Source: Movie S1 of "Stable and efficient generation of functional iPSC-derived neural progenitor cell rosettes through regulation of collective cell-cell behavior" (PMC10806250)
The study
The authors culture human induced pluripotent stem cells (line 1383D6) on laminin 511-E8-coated plates and test what botulinum hemagglutinin (HA), a protein complex that binds E-cadherin and disrupts cell-cell adhesion, does during undirected differentiation and during directed differentiation towards neural progenitors.

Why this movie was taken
It follows cell behaviour and culture morphology during directed neural differentiation. Cells were seeded as single cells on day 0, then kept in knockout serum replacement-based medium with LDN193189 and SB431542 (dual SMAD inhibition) on days 1-9. Left panel: without HA. Right panel: with HA (40 nM, days 1-21). Phase-contrast time-lapse, no fluorescent markers; the methods give a x4 objective and images every 30 min for 24 h, but the day printed in each panel runs from 0 to 21, so the exact frame interval is unsure. A scale bar is drawn in each panel; its length is not stated.

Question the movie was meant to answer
How do the arrangement, movement and overall morphology of the cells change over the culture period, and does HA exposure alter this?

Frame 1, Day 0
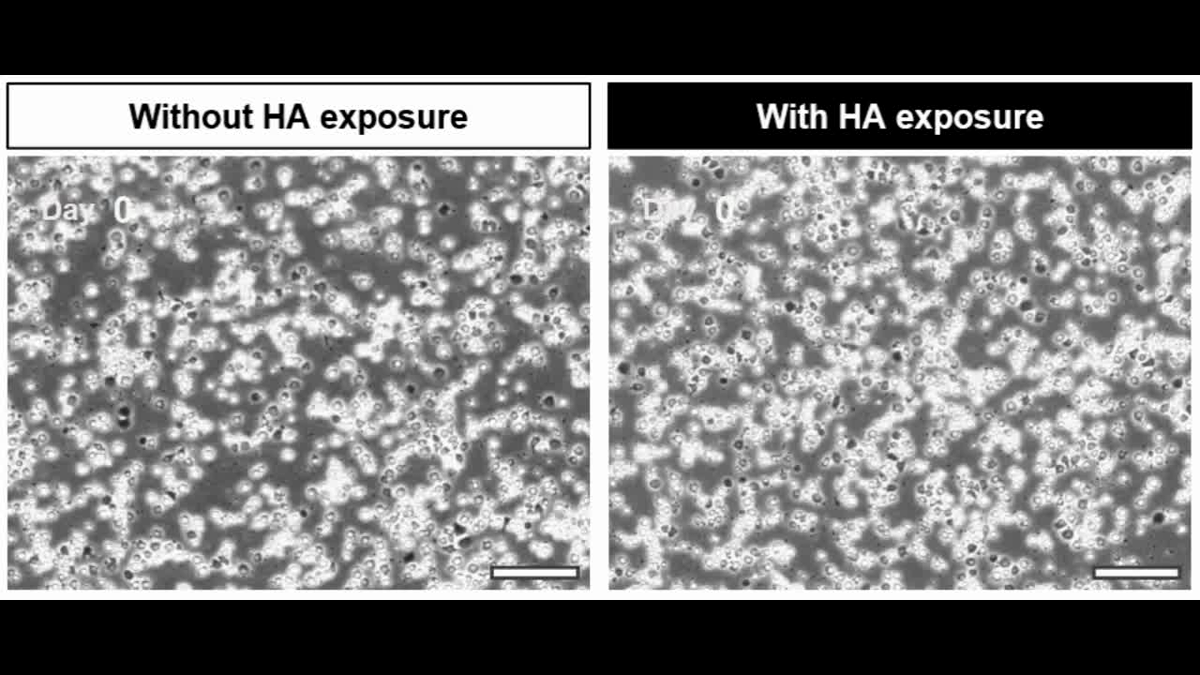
These human iPSCs are epithelial-like cells that live between two kinds of adhesion. Integrins, mainly α6β1, hold them to laminin 511-E8, while E-cadherin, tied to actin through catenins, joins neighbours into compact colonies. In the coming days LDN193189 will block BMP receptors and SB431542 will block activin/nodal/TGF-β receptors, which in other cultures removes support for pluripotency and non-neural fates and favours neuroectoderm. Neural commitment normally brings a switch from E-cadherin to N-cadherin. HA binds E-cadherin but, in earlier work, not N-cadherin, so it should loosen cells that still depend on E-cadherin and may spare those that have switched. The experiment probes whether that changes how the cells move and assemble.

At day 0 the cells have only just been seeded and have not built an epithelium. Nearly all are round and tall enough to refract strongly, giving bright phase halos, and bare substrate lies between singles and small clumps. These clumps probably reflect chance settling at high density rather than mature junctions. The few dark cells could be dying or lying at another focus. HA starts on day 1, so both cultures are at an untreated baseline; the slightly denser packing in the HA-designated field is most likely seeding variation.

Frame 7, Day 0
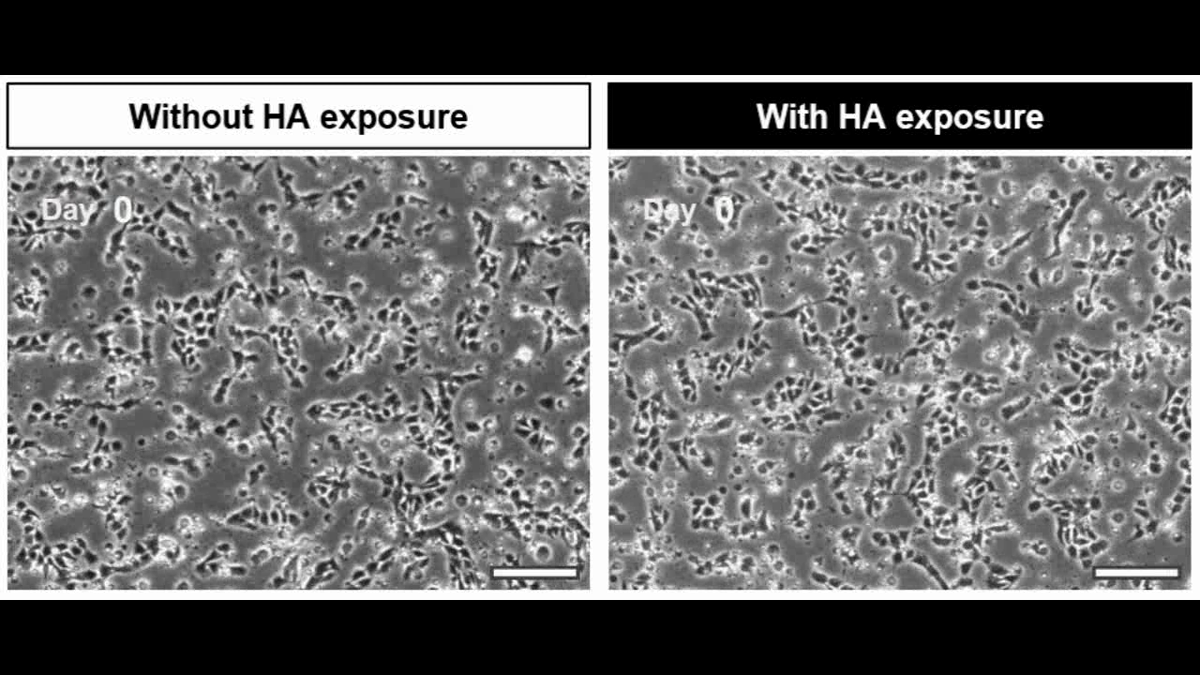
The iPSCs have attached to the laminin and spread: the tall, refractile spheres have flattened into dark polygonal or spindle-shaped cells. The halos fade first, then many cells lengthen and send processes across bare substrate. Integrins binding laminin 511-E8 probably drive this by triggering actin-based protrusion. A ROCK inhibitor, commonly added when seeding single iPSCs, would encourage such loose, elongated shapes, but its use here is not stated.

The cells are also gathering into islands and chains several cells long, so neighbours now share sustained contacts and E-cadherin junctions are probably forming, though phase contrast cannot show them. Bright round cells and granular fragments remain among the islands, probably cells that failed to attach or died after dissociation.

Both cultures follow the same course, as expected before HA. The few dark cells noted at the start were more likely early spreaders than dying cells, since nearly all attached cells now look that way.

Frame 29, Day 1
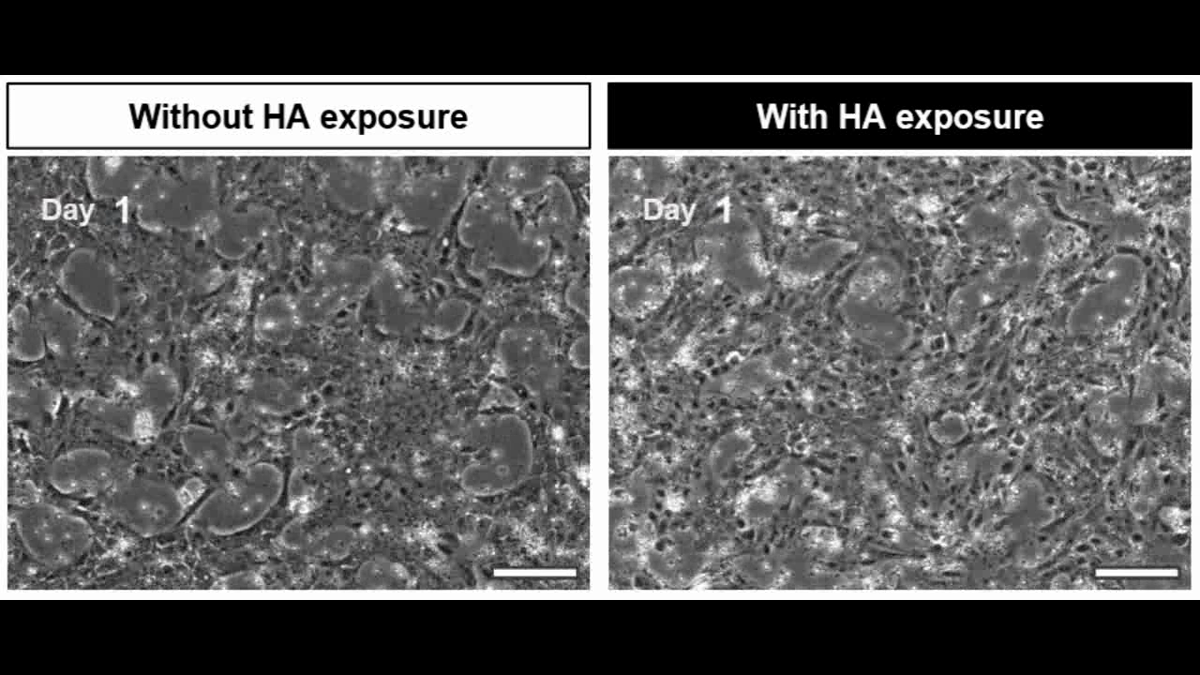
The iPSCs first draw together into thick cords, then fill back in, and finally change shape in one step. Through the first half of the interval, islands and chains merge while smooth, apparently bare substrate grows from about 11 to 16% of the field without HA and from about 6 to 11% in the HA-designated field. Cells are therefore being pulled into the network, probably by cell-cell adhesion and contractility, not only spreading. Migration, spreading and division then shrink the gaps to about 8 and 4%. Remaining gaps are rounded, with elongated cells stretched along their concave edges, which suggests tension between anchored points.

At the last image, both cultures lose their halos together and both fields shift, as expected if the plate was taken out for the day 1 medium change. Without HA, cell borders largely vanish as cells flatten. Removal of a ROCK inhibitor, if one was used, could flatten them this fast, and a changed focus may exaggerate it, so this need not mean that an epithelium has formed.

Cells in the HA culture flatten too but stay a little more distinct. HA has only just been added and this field was denser from the start, so the difference cannot yet be credited to weakened E-cadherin adhesion. Bright granular patches in both are probably dying or detached cells.

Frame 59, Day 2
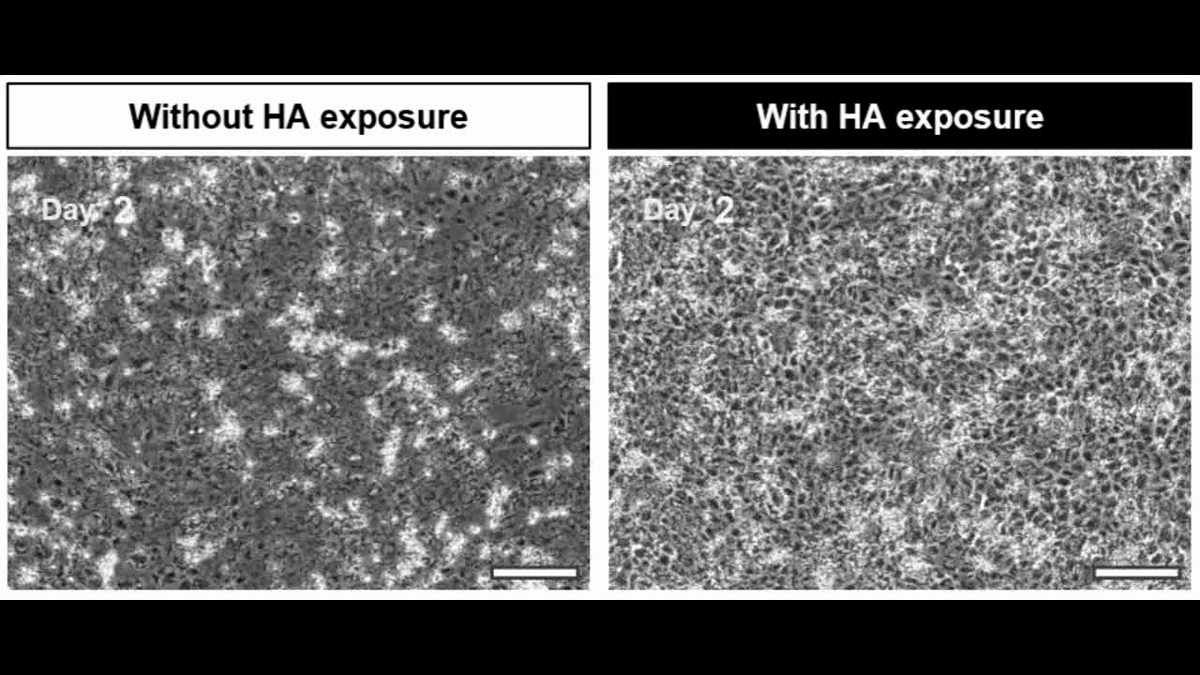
Both cultures close their gaps, but the HA-treated cells do so first and look different while doing it. Early in the interval, the taut, rounded gap margins disappear and cells that had stretched along them point inward. This suggests protrusion-driven crawling over laminin, too fast for division alone. With HA, almost no smooth area is left by the start of day 2. Without HA, smooth areas still cover several per cent of the field then and fill only during day 2. Looser E-cadherin contacts could free cells to crawl into gaps, but the HA-treated field was also denser from seeding.

Without HA, separate dark cells reappear for some hours, then merge into a fine-grained sheet with faint borders, as expected if E-cadherin junctions pull neighbours flush. With HA, spread, often elongated cells become compact and polygonal, yet stay outlined by bright halos, suggesting taller, rounded edges with looser contacts, though adhesion is not measured. Substrate adhesion and growth evidently persist.

Bright patches build up through the day, then drop in one step midway through day 2 in both cultures, about a day after the first such step. A daily medium change that rinses away loose or dying cells would explain this. Patches return within hours.

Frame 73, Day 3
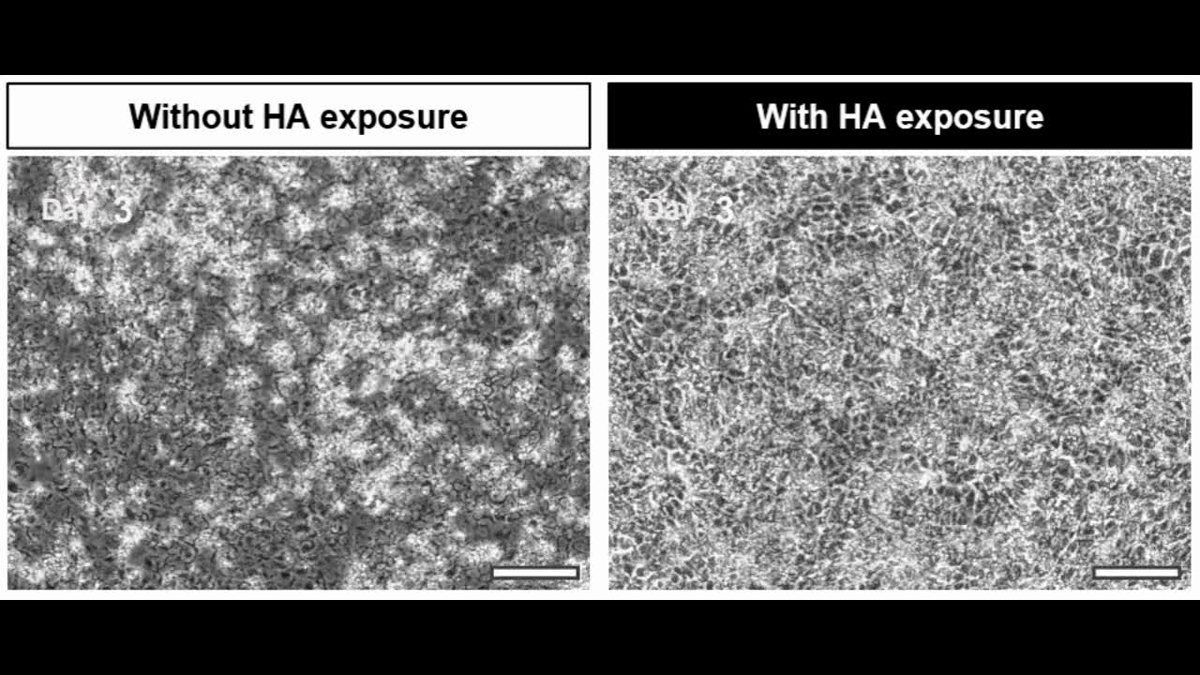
Both cultures are now crowding after confluence, but they distribute the extra cells differently. Without HA, cells pack into many small bright clusters. Short streaks and spots multiply, broaden and begin to merge, until they cover about a tenth of the field, while flatter, darker cells persist between them. Their fine, cell-scale grain suggests that living, thickened epithelium contributes, but similar patches were swept away in one step half a day before, so shed or loosely attached cells may also collect here. Proliferation in a sheet held by E-cadherin and actomyosin tension could cause local compaction, because attached neighbours cannot easily spread out the crowding.

With HA, the haloed mesh becomes finer and more even, leaving only scattered groups of larger polygonal cells. Looser E-cadherin contacts probably let cells slip past one another and even out density, but higher starting density could also contribute. Clusters and larger-celled areas shift position in both cultures, so the sheets are still rearranging. Dual SMAD inhibition should be starting neural induction, but shape alone cannot show it.

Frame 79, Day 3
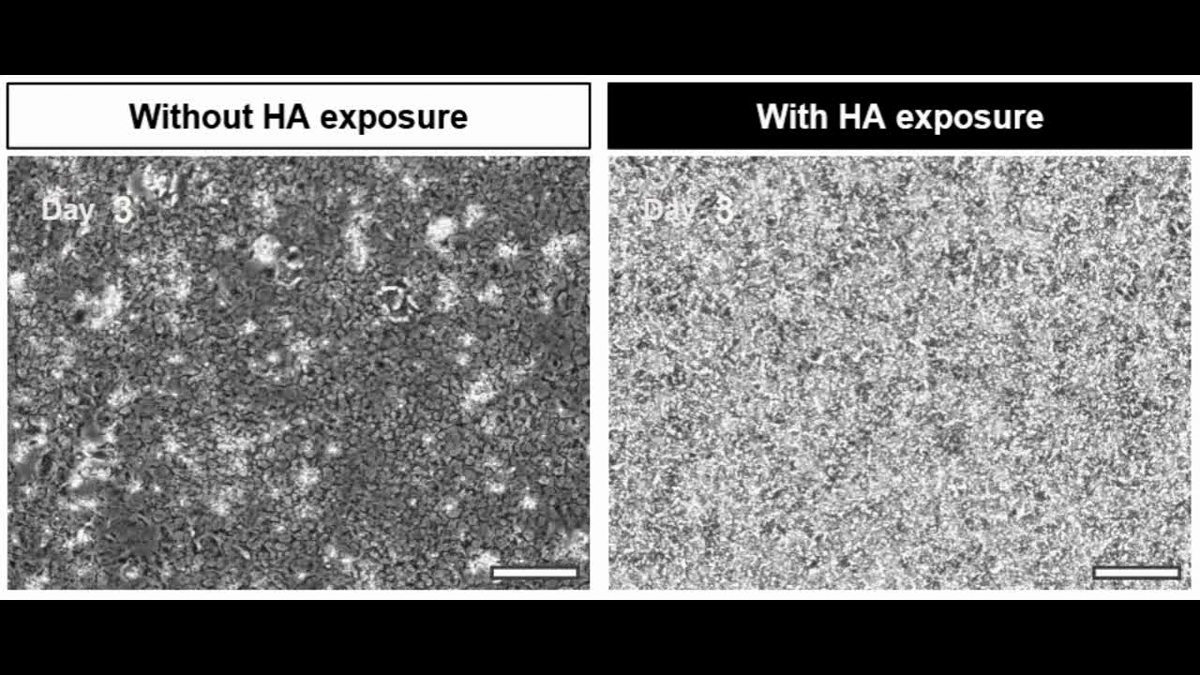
Both cultures keep crowding, then change in a single step, but in opposite directions. At first, without HA, the bright clusters broaden and merge to about 16% of the field, while with HA the groups of larger polygonal cells shrink into the mesh. Within about an hour, nearly all clusters vanish without HA, exposing a continuous sheet of small, tightly packed cells. With HA, the field instead brightens strongly and the mesh becomes finer and almost uniform. Both fields also shift by a similar amount, and comparable steps came about one and two days before, so a daily medium change is the likely trigger.

The same handling therefore acts differently on the two tissues. Without HA, the clusters may have been loose or extruded cells that were washed away, or local doming that relaxed. With HA, cells may round up or rise at their edges when disturbed, as weakly joined cells could, though a focus change can also brighten a field. Small bright spots soon return without HA, and a broken bright ring appears in the sheet, perhaps around extruding cells or a small local detachment.

The underlying difference persists: cells without HA remain flush and dark-bordered, while HA-treated cells stay individually haloed and evenly dense, consistent with looser E-cadherin contacts.

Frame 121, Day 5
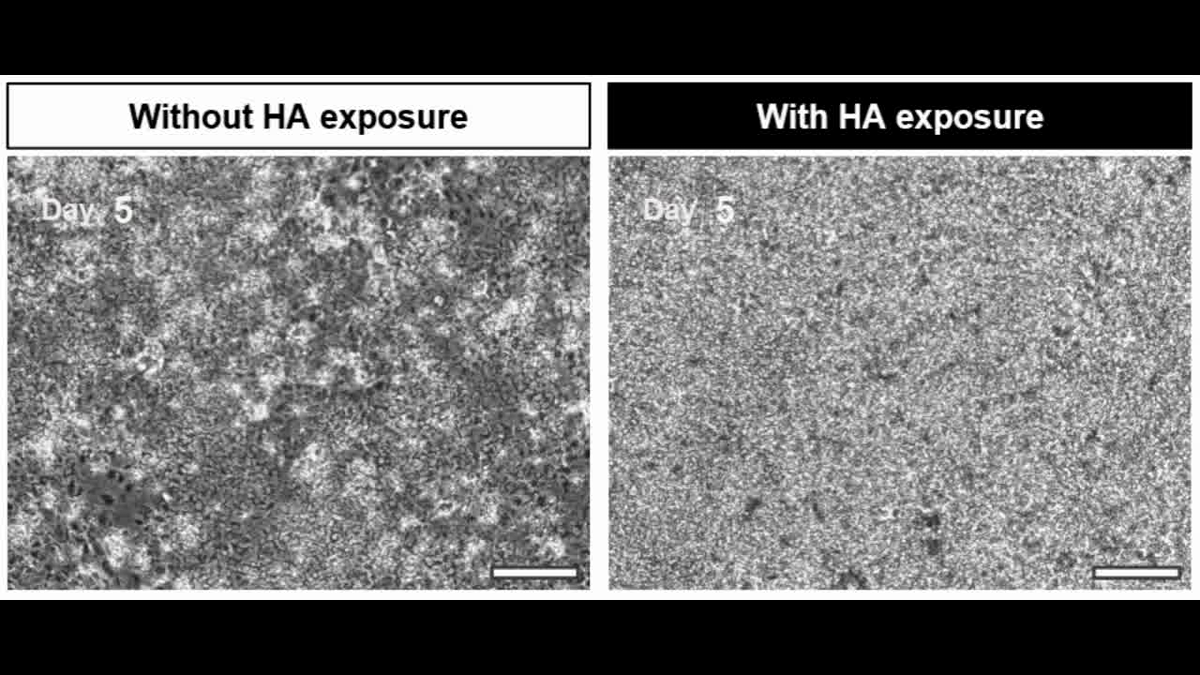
The culture without HA repeats its daily build-up and reset, while its cells keep getting smaller and more crowded. Bright clusters return within hours during day 3, level off at nearly a tenth of the field, then drop midway through day 4 in one step, along with small loose bright bodies, and regrow by day 5. The reset again comes about a day after the last and shifts both fields, so medium change is its likely cause. New clusters do not copy the pattern lost before, so they are not fixed thickenings. The quick, widespread return makes wash-off of shed cells alone less complete; reversible thickening, or perhaps fluid-filled domes under a well-sealed epithelium, could contribute. Flat patches of larger, sparser cells, clearest along one edge by day 5, probably reflect stretching between compacting areas or a different fate.

HA-treated cells gather into a few elongated, swirled groups before the same step, then brighten and return to a finer, almost uniform mesh that slowly darkens and gains a few small dark spots. Proliferation evidently continues, but weaker E-cadherin coupling probably prevents crowding or tension from concentrating locally. Neural identity remains untested here.

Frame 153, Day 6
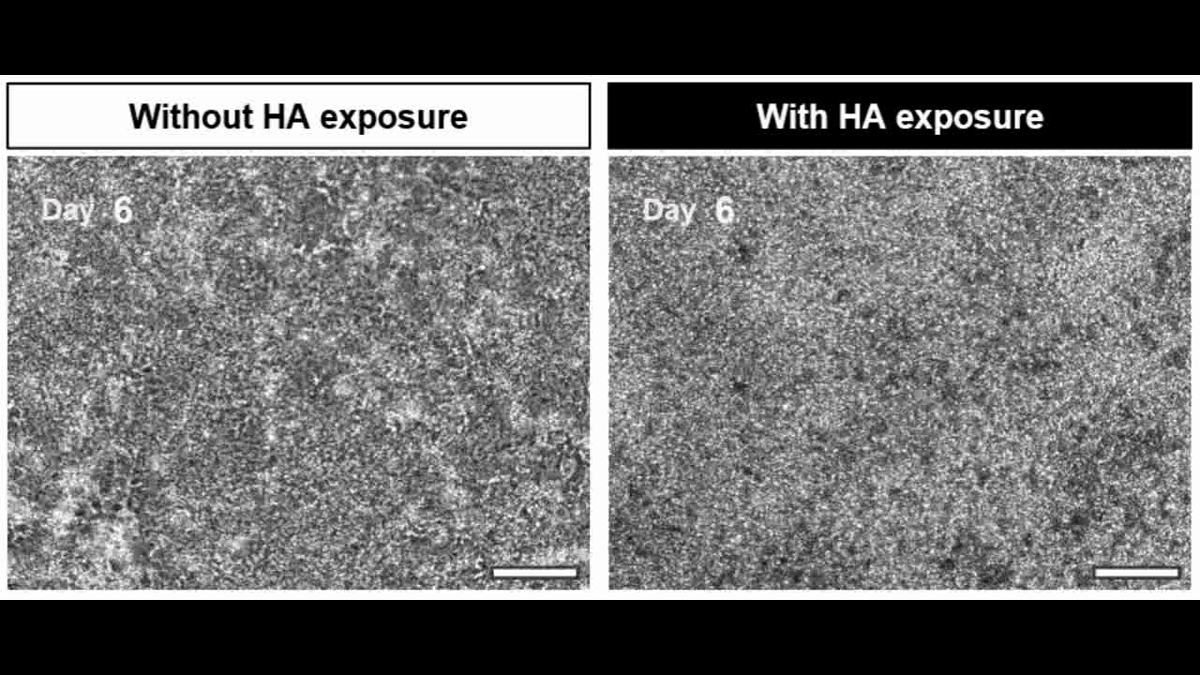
The culture without HA is evening out: its small cells take over the flat, larger-celled patches, and its bright clusters shrink with each daily cycle. A step midway through day 5 again cuts the clusters, from about 4 to 1% of the field, but afterwards they regrow only weakly, to about 2%. Short, bright, branching cords stand out from that step around the remaining larger-celled areas, then mostly dissolve by day 6, leaving a finer, more continuous sheet. The cords are probably raised margins where compact tissue meets flatter cells. Medium changes therefore remove clusters abruptly, but the weaker return after each change suggests that crowding is bringing the areas between clusters to a similar height and density, or that fewer cells are being shed.

With HA, the nearly uniform mesh becomes mottled as small dark spots multiply and join into broad, ill-defined patches. My earlier view that weakened E-cadherin coupling keeps density even now needs limiting: some local unevenness develops, perhaps through thickening or layering, although focus could contribute. The cultures look more alike, compatible with both forming dense neuroepithelium, but cadherin switching and neural identity remain unseen.

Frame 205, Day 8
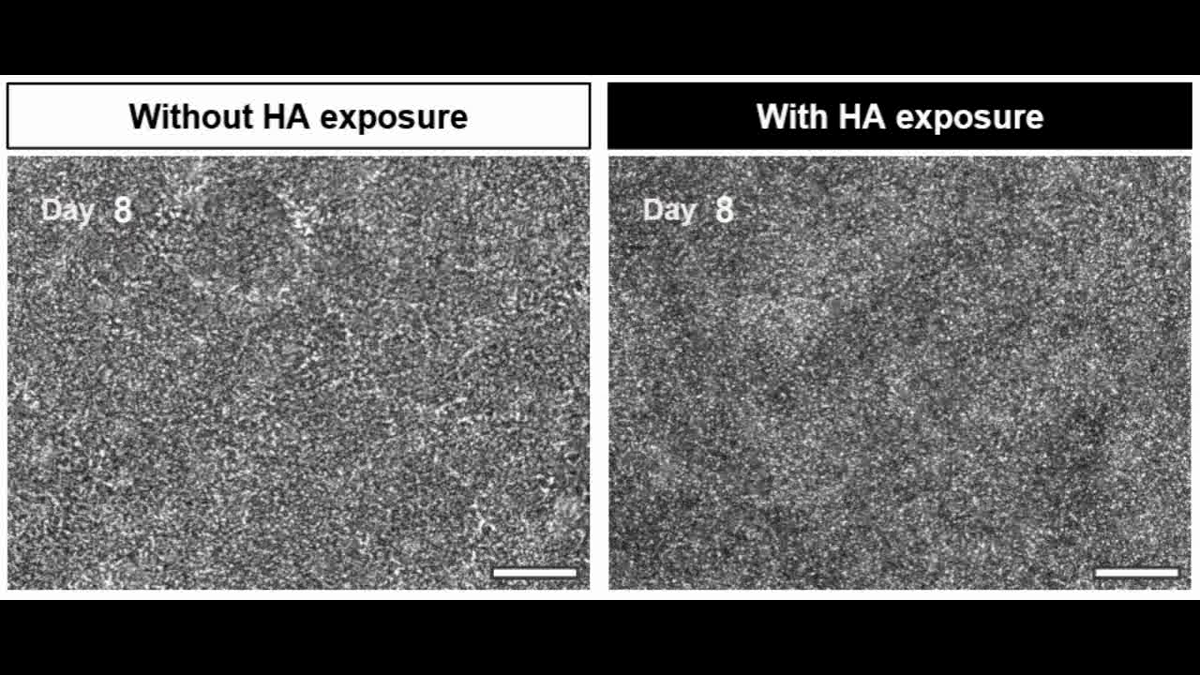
Both cultures are maturing into dense, fine-grained sheets. Without HA, the last flat patch of larger, outlined cells stands out from midway through day 6, then shrinks through day 7 and is almost gone by day 8. Its slow loss fits invasion by proliferating, compacting neighbours, or its own cells dividing and packing. Near the top, brighter tissue now borders a rounded area of fine-grained cells. This may be a shallow dome or a compact domain pulled together by actomyosin tension; phase contrast cannot show neural rosette polarity.

With HA, most dark spots vanish midway through day 6, in the same step that re-exposes bright cords without HA. Both fields shift in that step, which falls on the daily schedule of the earlier ones. My suggestion that the spots marked layering is therefore weakened: loose material rinsed off at a medium change, or a changed focus, is likelier. Broad, soft-edged bands emerge by day 8, probably gentle thickness differences, though uneven illumination could contribute. HA-treated tissue still lacks sharply bounded domains, consistent with weaker E-cadherin coupling spreading tension more evenly.

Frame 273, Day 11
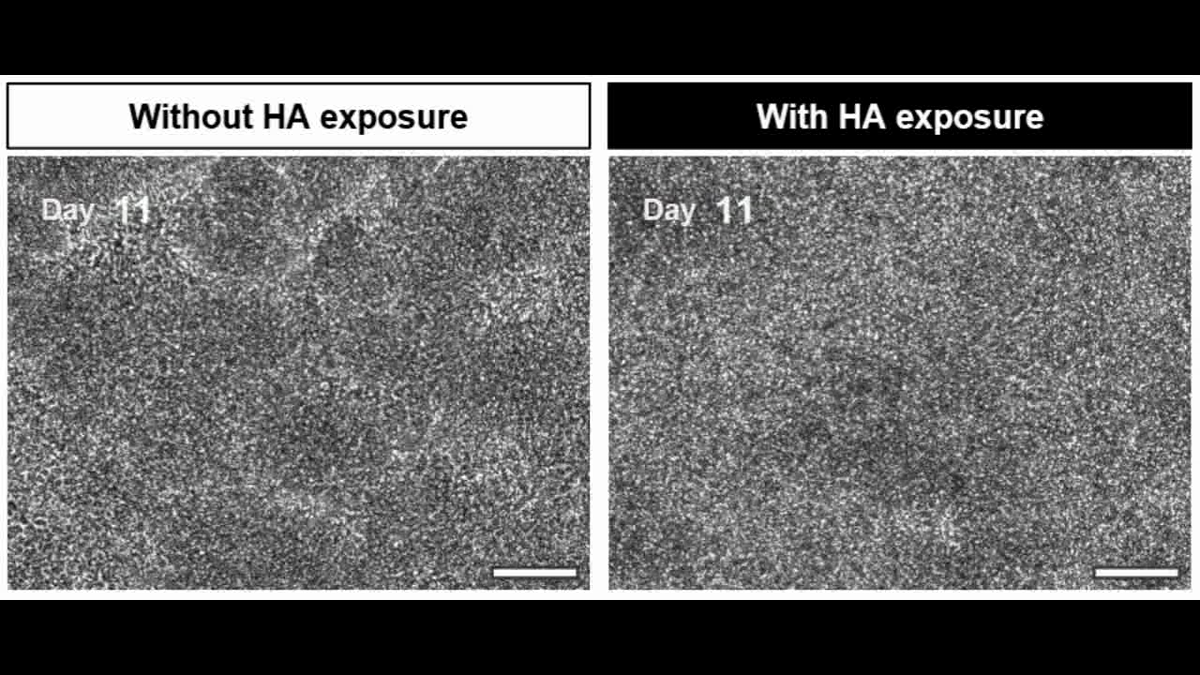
The culture without HA is consolidating into broad tissue domains. The rounded area seen on day 8 keeps its place through day 11, while brighter bands and patches come to surround several other fine-grained, darker areas. Their persistence makes a transient fluid-filled dome less likely than uneven thickness, with continued crowding and actomyosin tension gathering cells into thicker ridges; phase contrast cannot confirm height. Dual SMAD inhibition ends after day 9, but no abrupt change in form marks it.

With HA, the soft-edged bands sharpen through day 9, then largely fade on day 10 as the sheet returns to a finer, more even grain. A few hours after the day 10 medium change, a bright band with fine cross-striations flares for a single time point. About four hours later two shorter ones flare at separate sites, one after the other. Each dims within about an hour but leaves a faint line or patch at its own site. A drifting fragment would not readily leave fixed traces at three places, so brief buckling or small tears that relaxed and closed are my best guess, though loose material cannot be excluded. The HA-treated sheet is therefore smooth overall but apparently not free of local mechanical stress. Neural identity is still unseen.

